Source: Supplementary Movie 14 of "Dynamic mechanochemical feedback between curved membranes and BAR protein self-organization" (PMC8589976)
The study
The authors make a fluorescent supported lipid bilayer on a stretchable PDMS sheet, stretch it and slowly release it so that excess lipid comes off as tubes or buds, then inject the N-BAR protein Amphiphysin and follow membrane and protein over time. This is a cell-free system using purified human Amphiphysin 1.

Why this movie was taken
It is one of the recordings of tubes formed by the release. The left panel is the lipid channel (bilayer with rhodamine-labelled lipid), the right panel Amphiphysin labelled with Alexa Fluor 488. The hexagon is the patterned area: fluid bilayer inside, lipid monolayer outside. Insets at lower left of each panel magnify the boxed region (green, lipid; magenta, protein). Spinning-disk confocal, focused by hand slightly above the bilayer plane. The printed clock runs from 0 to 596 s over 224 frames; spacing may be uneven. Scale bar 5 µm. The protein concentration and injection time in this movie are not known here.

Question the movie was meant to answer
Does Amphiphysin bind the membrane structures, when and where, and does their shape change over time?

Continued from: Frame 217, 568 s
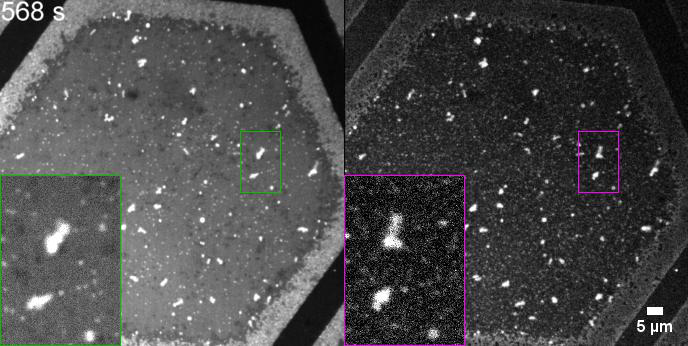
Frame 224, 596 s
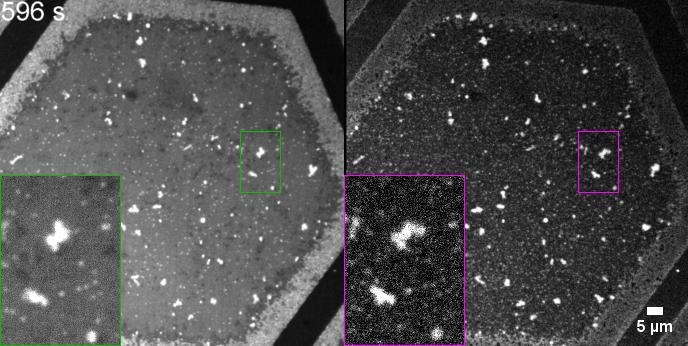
The Amphiphysin-coated tubes end the movie as short, jointed bodies that keep refolding, not as straight, rigid tubes. The upper inset tube hooks at 572 s, opens into a rod with lumps along it at 576 s, and zigzags at 584 s. At 588 s it shows a broad head on a thin stalk in both channels, and by 596 s it is a compact, branched-looking body. Its widest part lay at the base at 568 s but at the free end at 588 s, so the basal knob described earlier is unlikely to be a fixed swelling. Folding explains this shift most simply, though wide and narrow membrane regions coated by protein could also coexist.

The lower tube passes through L and forked shapes but never regains its long arcs, so lasting remodelling or partial shortening is now more plausible. A tube near the right edge compacts, then reopens as a Y, again partly reversible. Protein stays on these bodies, and neither inset tube visibly breaks.

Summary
When the stretched support relaxes, the bilayer stores its excess area in tubes and buds. At 0 s these are smooth and protein-free, and the tubes are flexible tethers with fixed bases and swinging free parts. Injection is marked at 44–60 s. Faint Amphiphysin on buds is suggested within the next minute by averaging, and becomes visible on buds and tube bases by 240 s. Tube shafts become traceable from about 348–376 s as loading and focus rise together. Protein on tubes relative to lipid then climbs steadily, about sixfold from 360 s to the end.

Shape changes in two phases. The upper inset tube shortens from 9–10 µm around injection to 5.5–6 µm by 360 s and thickens, while almost bare. From about 440 s tubes look lumpier, and from 460–484 s both inset tubes shorten, fold at sharp joints and compact. By 596 s few tubes exceed 4 µm. Reopening shows that folding and tilting explain part of this. Neither inset tube visibly breaks.

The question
Binding is clear. It grows first on buds and bases, then along tubes, and exceeds the flat sheet, although focus above the bilayer favours protrusions. Blank protein insets at 320, 332 and 348–356 s are sideways jumps of the protein image, not unbinding; matching shapes, not position, prove binding.

Shape does change, but not all of it needs Amphiphysin. In the study's protein-free recording (Supplementary Movie 3), tubes also relax to buds over minutes, and with Neutravidin (Movies 4 and 5) they shorten to compact bodies. What stands out here is repeated sharp folding and branched or forked bodies as coverage rises, mostly unlike the smooth rounding in those recordings, though one Neutravidin tube also turns wavy. An Amphiphysin contribution is likely but unproven, as are constriction and tube radii.

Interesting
First, the large bud in the inset's lower corner is bright in lipid but carries less than half the protein signal of nearby tubes at 454 s, then narrows the gap by 596 s. Lower curvature could slow binding. Confidence is moderate, since focus and saturation interfere. Protein-to-lipid ratios from z-stacks across structures of known radius would test this.

Second, tubes become jointed and compact as protein increases, rather than straight. Stiff patches joined by soft segments, adhesion between folded segments, or protein acting on tubes already relaxing could explain it. At 0.5 µM Amphiphysin (Movie 9), long thin tubes grow instead, so coverage or its rate may select the shape. The trend is fairly secure, the mechanism speculative. Matched protein-free and scaffold-defective controls, a concentration series and super-resolution or electron microscopy would help.

Third, by 596 s protein marks the granular patch boundary, the sheet and the monolayer about threefold above the lipid-free gap. Flat bilayers in the unstretched control (Movie 6, 0.25 µM) also collect protein in fine specks and along the boundary, so this need not involve tubes. Packing defects or nonspecific adsorption are possible. Helix-deficient protein and an inert labelled protein would separate these.

